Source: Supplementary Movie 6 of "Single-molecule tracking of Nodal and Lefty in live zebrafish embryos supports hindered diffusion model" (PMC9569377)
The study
The authors use reflected light-sheet microscopy in live early zebrafish embryos (128-cell to sphere stage) to follow individual molecules of the secreted signals Nodal (Cyclops, Squint) and Lefty outside cells.

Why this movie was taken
To show selected tracked molecules of the Nodal protein Cyclops up close. Embryos were injected with mRNA for HaloTag-Cyclops, labelled with JF549 dye, and for memGFP, which outlines cell membranes. There are three columns, apparently three separate examples. Top: single-molecule signal (bright spot on dark). Bottom: memGFP averaged over 10 frames, so a still reference image. Cyan lines: boundary of the region segmented as extracellular. Small dots or lines: detected position and track; their colour probably codes time, as in a related figure, but this is not stated for the movie. Frames are 11.7 ms apart; the clock runs from 0 to 1743.3 ms. Scale bar 0.5 µm; camera pixel 166 nm.

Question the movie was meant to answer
How does the position of each tracked Cyclops molecule change over time relative to the membrane signal, and for how long is it detected?

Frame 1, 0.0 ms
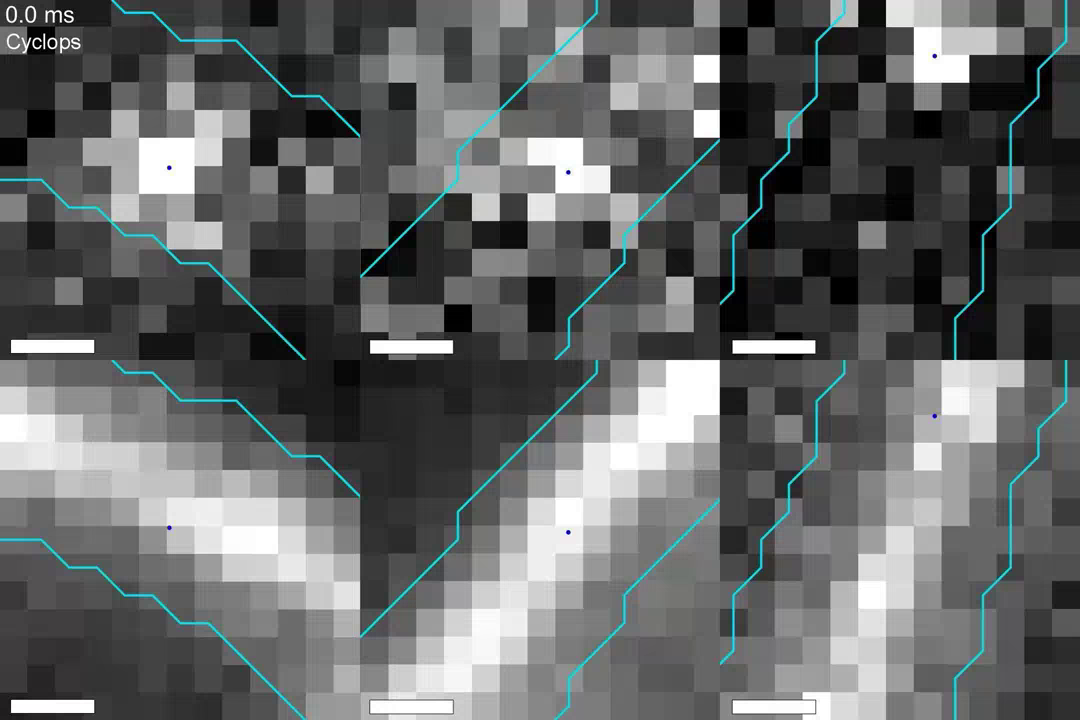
Blastula cells of the early zebrafish embryo signal to one another across narrow fluid-filled clefts, and Cyclops is one of their Nodal ligands. Cells translate the injected mRNA and secrete HaloTag-Cyclops. From other work, Nodal in the cleft can diffuse freely or bind Activin-type receptors such as Acvr2b, and Lefty can bind it and antagonise signalling [PMC4887204]. The co-receptor Oep promotes capture by target cells and so limits Nodal's range [PMC8266389]. Whether surface proteoglycans also hold it in this embryo was not known in that earlier work. The experiment asks how long individual Cyclops molecules stay put, and where relative to the membranes marked by memGFP.

At time zero, each example has one tracked Cyclops molecule inside the segmented extracellular zone. The second lies on the memGFP ridge; the first and third lie on its flank, roughly one pixel from the brightest line. All three are therefore close to a cell surface, but the cleft and its two membranes blur into one band, so neither the cell contacted nor true binding can be assigned. Their JF549 signals are compact: freely diffusing Nodal, measured elsewhere at about 60 µm²/s [PMC4887204], would travel about a micrometre within one frame interval and smear out. These molecules are thus probably slowed or bound, though a single frame cannot show how long they stay so.

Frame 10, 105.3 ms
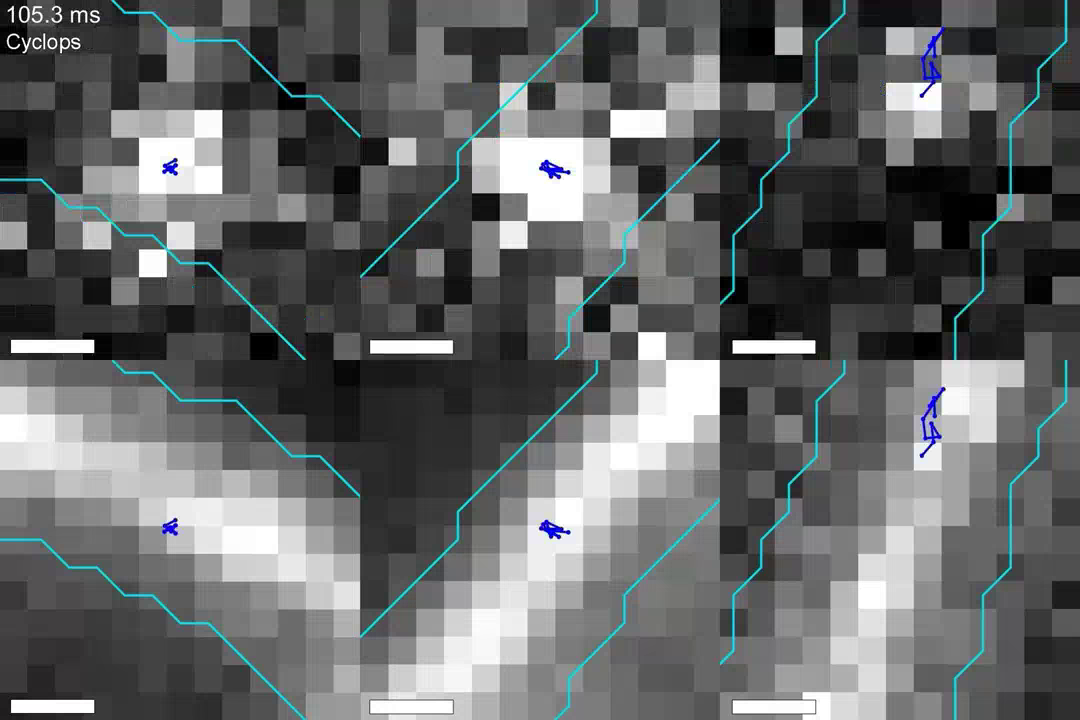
Two Cyclops molecules stay put for at least 105 ms while the third wanders along the cell surface, so proximity to the membrane does not mean the same mobility. The first molecule's positions fall within about 0.1 µm and the second's within about 0.2 µm, with no progressive drift. Much of that scatter could be localisation error for a dim single dye. Free diffusion would have carried them out of view by now, so both are probably bound, perhaps to receptors or proteoglycans, though the movie cannot identify the partner.

The third molecule first moves one way along the memGFP ridge, then reverses and passes its starting point, covering about 0.4 µm lengthwise but much less across. This back-and-forth suggests diffusion of roughly a few tenths of a µm²/s, far slower than free ligand. Cyclops may be riding a mobile membrane partner, or repeatedly binding and releasing. Cell movement is an unlikely cause of such rapid reversals. All three remain in the extracellular zone.

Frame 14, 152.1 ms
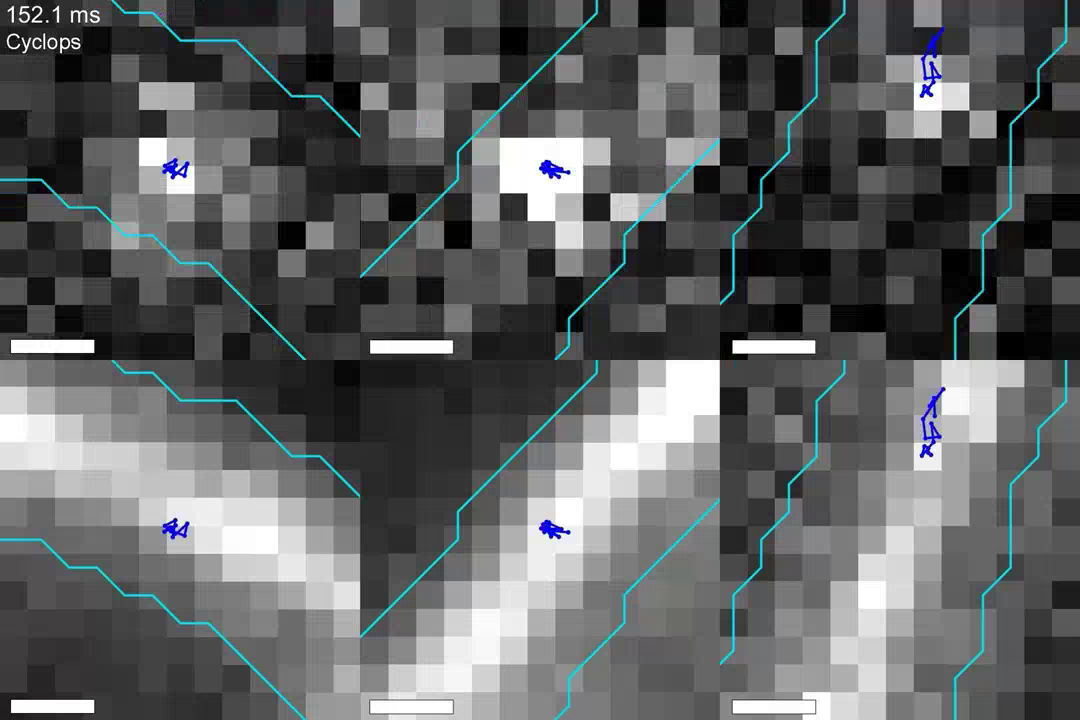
The third Cyclops molecule has paused. After ranging about 0.4 µm along the cell surface, it now stays within less than about 0.1 µm, near the end of its earlier path, from 105 to 152 ms. A ligand sliding on a mobile partner could be caught briefly by a less mobile receptor complex or matrix component, or held in a small membrane domain. With only four new steps, though, a chance run of short displacements remains possible, so the switch to a bound state is tentative.

The second molecule stays within its earlier cluster on the memGFP ridge, extending its dwell to at least 152 ms and strengthening the case for binding. The first remains local too, but its positions now spread over roughly 0.15 µm while its JF549 signal weakens and turns diffuse around 140 ms, then partly recovers. Dim light worsens localisation, and slight movement out of focus could cause the fading, so this does not demonstrate release. No molecule leaves the extracellular zone.

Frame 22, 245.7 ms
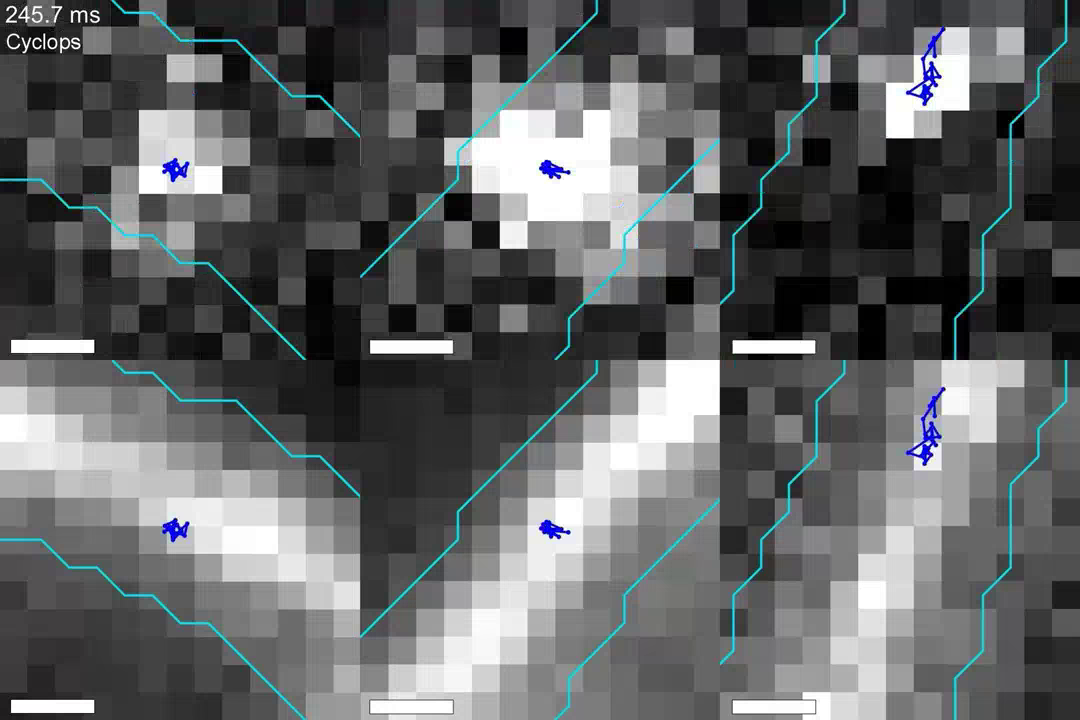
The first two Cyclops molecules remain held at the cell surface, extending their dwells to at least 245 ms, whereas the third molecule's pause loosens. Until about 187 ms the third stays near the end of its earlier path. It then makes a sideways step of roughly 0.1 µm, comes back, and partly retraces its route along the memGFP ridge. This weakens the case for a switch to an immobile state: it may be on a mobile partner in a small membrane domain, or briefly releasing and rebinding. The sideways step alone could be localisation error.

The first molecule's JF549 signal recovers while its positions stay within about 0.15 µm, so the earlier fading was probably dye or focus fluctuation rather than release. The second molecule adds no new ground to its cluster on the ridge. Its JF549 signal looks broader at the end, perhaps from out-of-focus or neighbouring labelled ligand, but one frame cannot show that another molecule joined it. All three tracked positions stay in the extracellular zone.

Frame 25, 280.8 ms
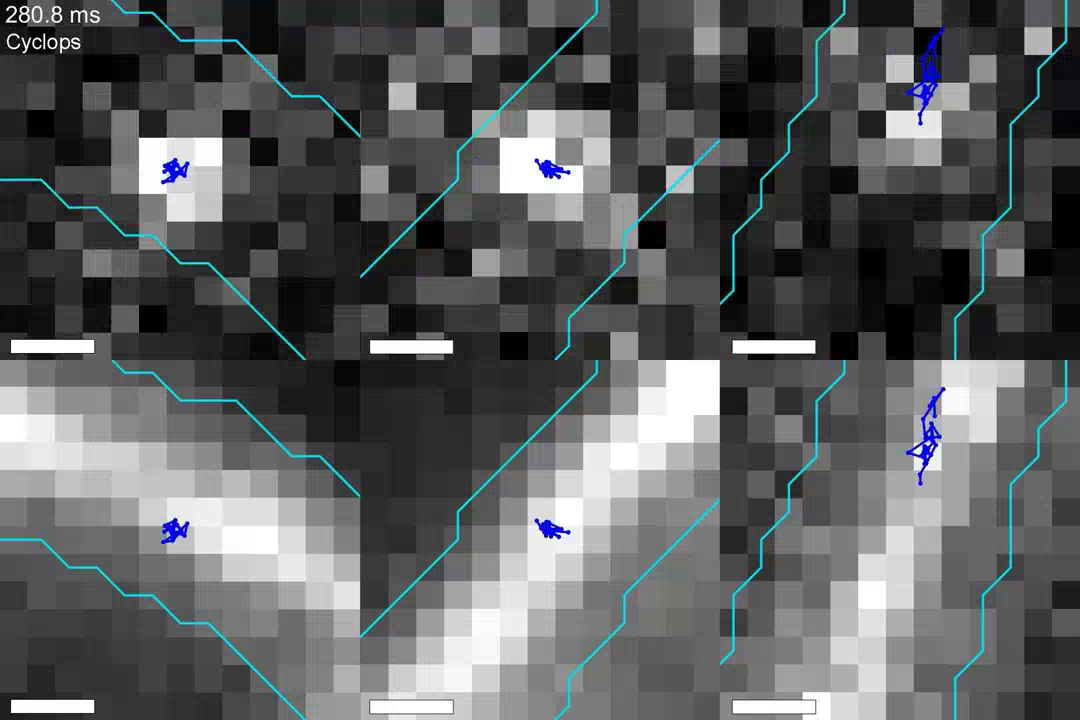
The third Cyclops molecule is moving along the cell surface again, while the other two remain held, with dwells now of at least 280 ms. By 269 ms the third passes the end of its earlier path, and by 280 ms it is roughly 0.1 µm beyond it. Its explored stretch of the memGFP ridge is now nearly 0.6 µm long but still narrow. This further weakens the idea of a fixed trap: slow diffusion on a mobile partner, or repeated release and rebinding, fits better. Its JF549 signal dims in the latest frame, perhaps through noise, dye fluctuation or defocus, so release cannot be inferred.

The second molecule's broad JF549 signal shrinks back to a compact spot over about 35 ms, while its position shifts by less than 0.1 µm. The extra signal was therefore transient, possibly another labelled ligand passing nearby, and did not visibly dislodge the tracked one. The first molecule's new positions stay within its roughly 0.15 µm cluster.

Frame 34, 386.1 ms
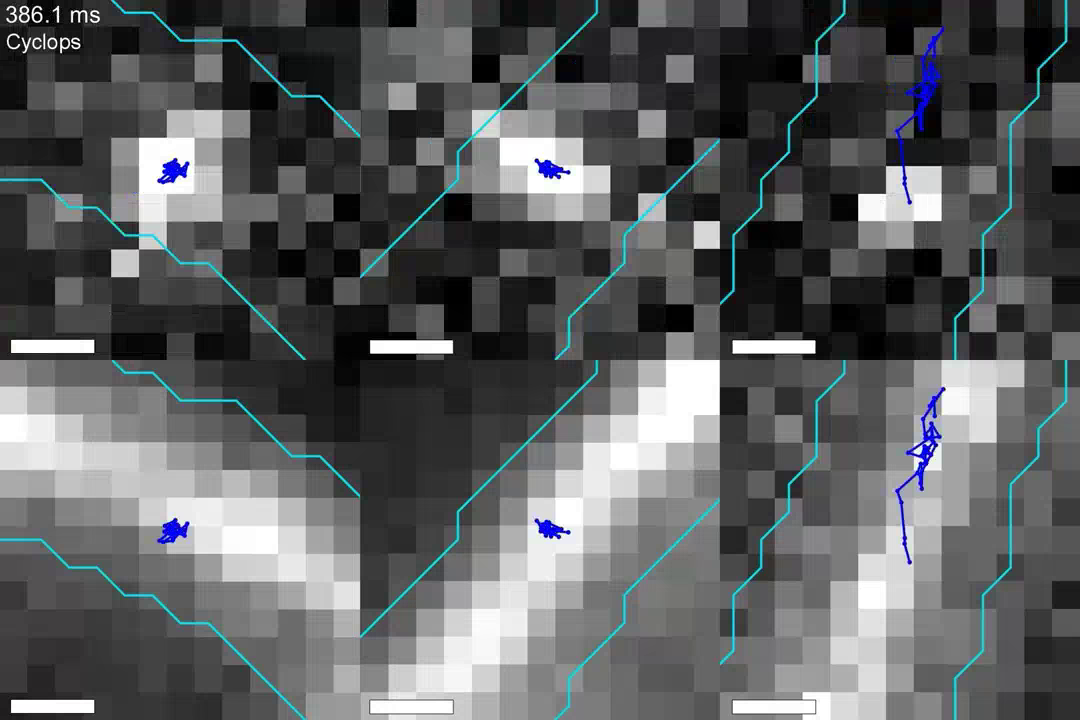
The third Cyclops molecule reverses once more and then makes its largest excursion so far along the cell surface. From about 292 to 316 ms it slips back by roughly 0.15 µm. It then turns, shifts sideways and travels about 0.5 µm along the memGFP band by 386 ms, including one step of roughly 0.2 µm, bringing its explored stretch to about 1 µm. Its JF549 signal weakens and spreads around 351–363 ms, then reappears compact farther along as the old site goes dark. This suggests one molecule moving rather than scatter, although a swap with a second ligand cannot be excluded. Very brief release followed by rebinding nearby could produce such an excursion, but uninterrupted diffusion at about 0.4 µm²/s would also be expected to cover such a distance in some 60 ms stretch of a track this long, so it does not by itself show intermittent binding.

The first two molecules extend their dwells to at least 386 ms. The second's JF549 signal broadens again around 292–328 ms and then shrinks without displacing its track, so the excess signal is recurrent, perhaps from passing ligand or defocus. All three stay in the extracellular zone.

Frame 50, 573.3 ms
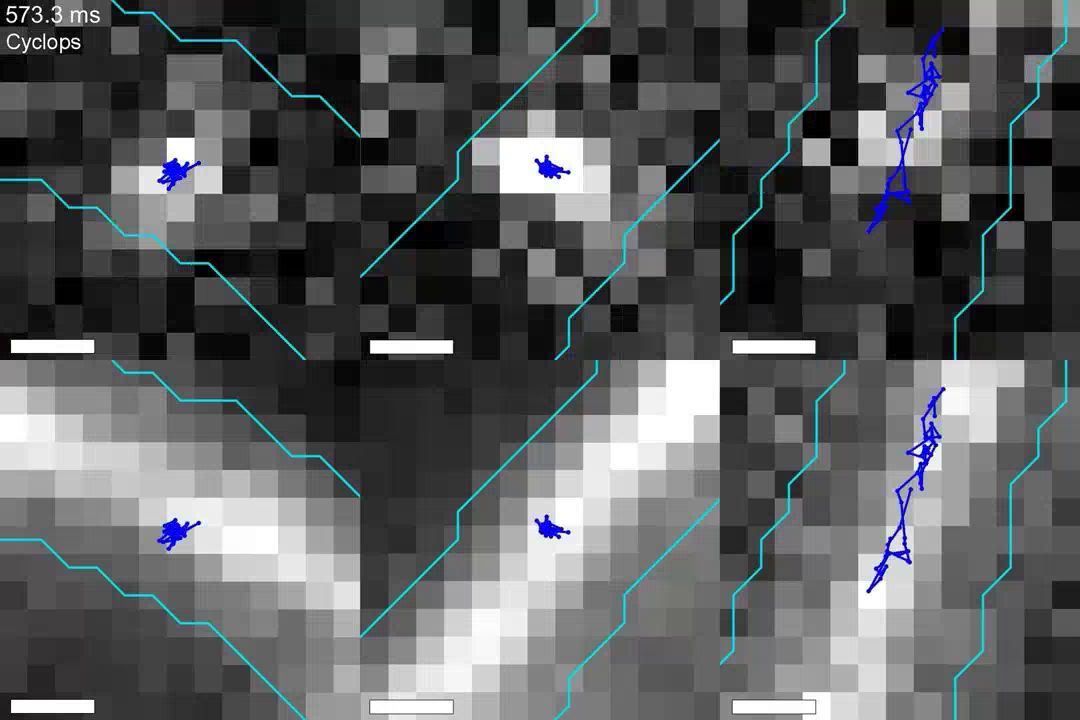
The third Cyclops molecule reverses and travels back along the cell surface, which argues against steady drift or directed transport. It lingers near its landing site until about 445 ms, then jumps roughly 0.25 µm farther within one interval, by 456 ms, bringing its explored stretch to about 1.3 µm. It stays within roughly 0.15 µm of that end until about 515 ms, then turns back, covering about 0.5 µm by 573 ms, and its JF549 signal moves with the track. This back-and-forth fits diffusion along the membrane or cleft. The lingering could be brief binding, but chance runs of short steps would look the same. A mobile partner with changing mobility, or a swap with another ligand, remains possible.

The other two molecules remain held, with dwells of at least 573 ms, so stable and mobile behaviour both persist beside the membrane. The first dims around 538–550 ms, then partly recovers. One position at about 550 ms, while it is dim, lies slightly outside its cluster and is not followed by an escape, so it is probably localisation error rather than release. All three tracked positions stay in the extracellular zone.

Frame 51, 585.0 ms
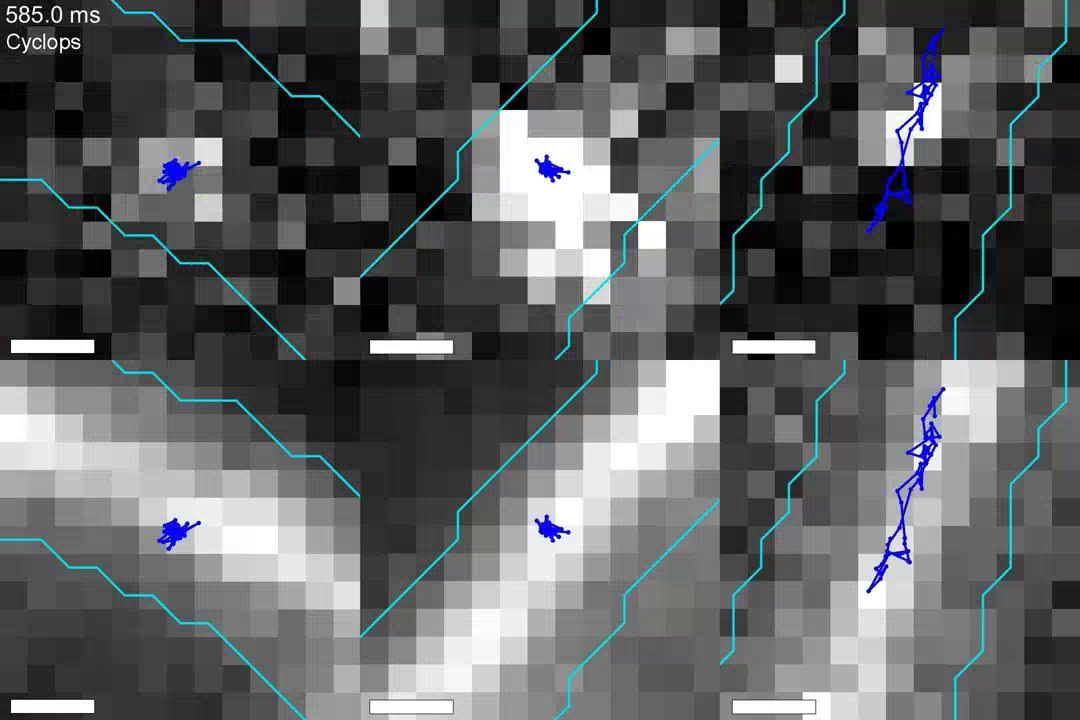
The third Cyclops molecule continues back along the cell surface, re-entering the stretch of memGFP band it explored earlier. It moves roughly 0.1 to 0.2 µm in this single 11.7 ms interval, and its JF549 signal shifts the same way. Retracing its route fits diffusion confined to the membrane or cleft, but one step cannot tell sliding on a mobile partner from brief release and rebinding.

The second molecule remains held, its new position only a few hundredths of a micrometre beyond the cluster's edge, although the JF549 signal around it suddenly expands into an irregular patch reaching beyond the segmented zone. Another labelled ligand smeared by rapid motion, or out-of-focus fluorescence, could cause this; the tracked molecule need not have moved. The first molecule's signal fades again, but its positions show no escape, so release cannot be inferred.

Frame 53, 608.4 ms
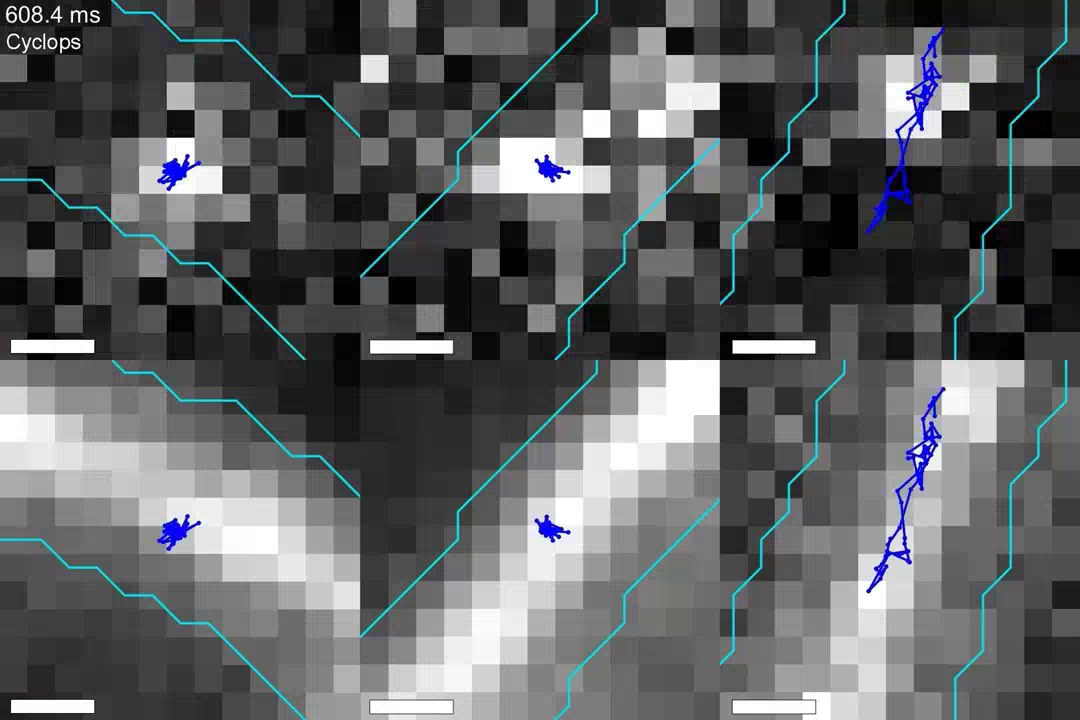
The second Cyclops molecule outlasts the burst of JF549 signal around it, so it probably remains bound while something labelled passes by. The patch shrinks within one frame interval and is compact by 608 ms, while the tracked positions stay in their cluster on the memGFP ridge, a dwell of at least 608 ms. I would now revise the earlier idea of one fast ligand: a single dye smeared over about a micrometre should look faint, whereas the patch was bright, so a multi-dye particle or out-of-focus cluster seems likelier, though display saturation hides the true intensity. Scattered signal farther along the ridge may be the visitor leaving, or noise.

The first molecule's JF549 signal brightens again at the same site, supporting dye or focus fluctuation over release. The third moves roughly 0.2 µm farther back along the membrane band, mostly by 597 ms, then slows within its early range, consistent with confined, uneven diffusion.

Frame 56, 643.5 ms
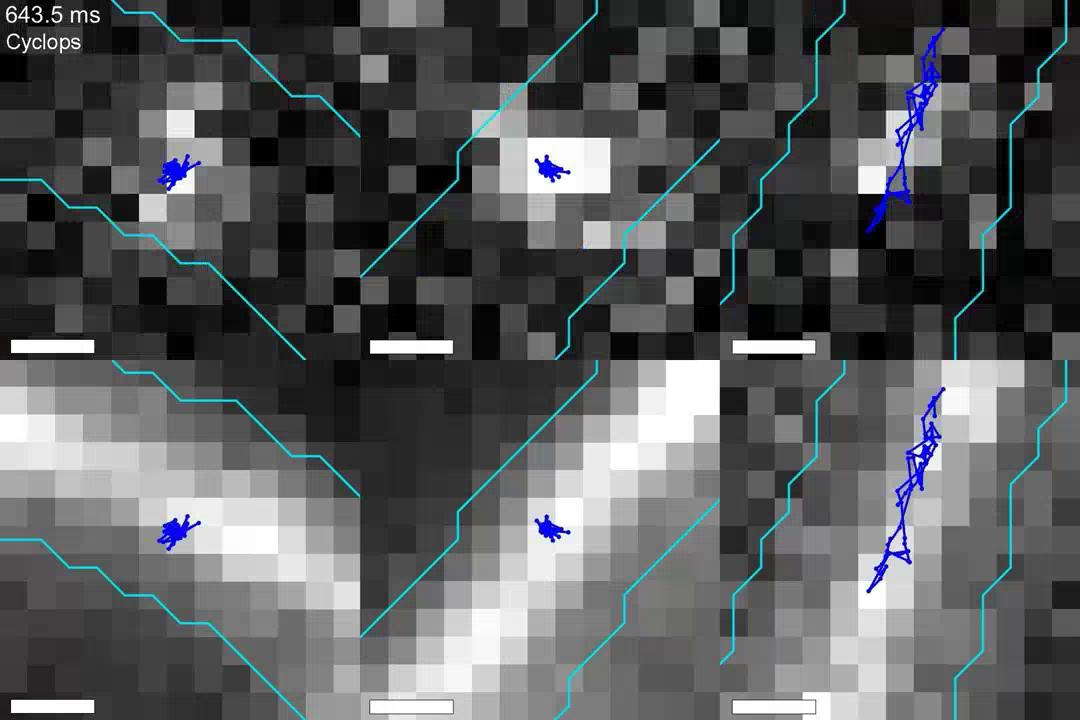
The third Cyclops molecule reverses yet again, turning from its early range and moving roughly 0.2 to 0.3 µm back toward the stretch it reached in its fast excursion. Its JF549 signal moves the same way and by 643 ms is weaker and stretched along the memGFP band, as expected if the ligand moves during the exposure, though noise could add to this. Repeated reversals over the same narrow path favour diffusion along the surface or cleft over transport. They still do not separate a mobile partner from brief release and rebinding.

The other two molecules remain held, with dwells of at least 643 ms. Beside the second, the scattered signal along the ridge is largely gone by 620 ms, so whatever caused it was transient and left the tracked ligand in place. The first molecule's signal is compact at 631 ms, then dims and breaks up at 643 ms without its track escaping, which does not by itself indicate release.

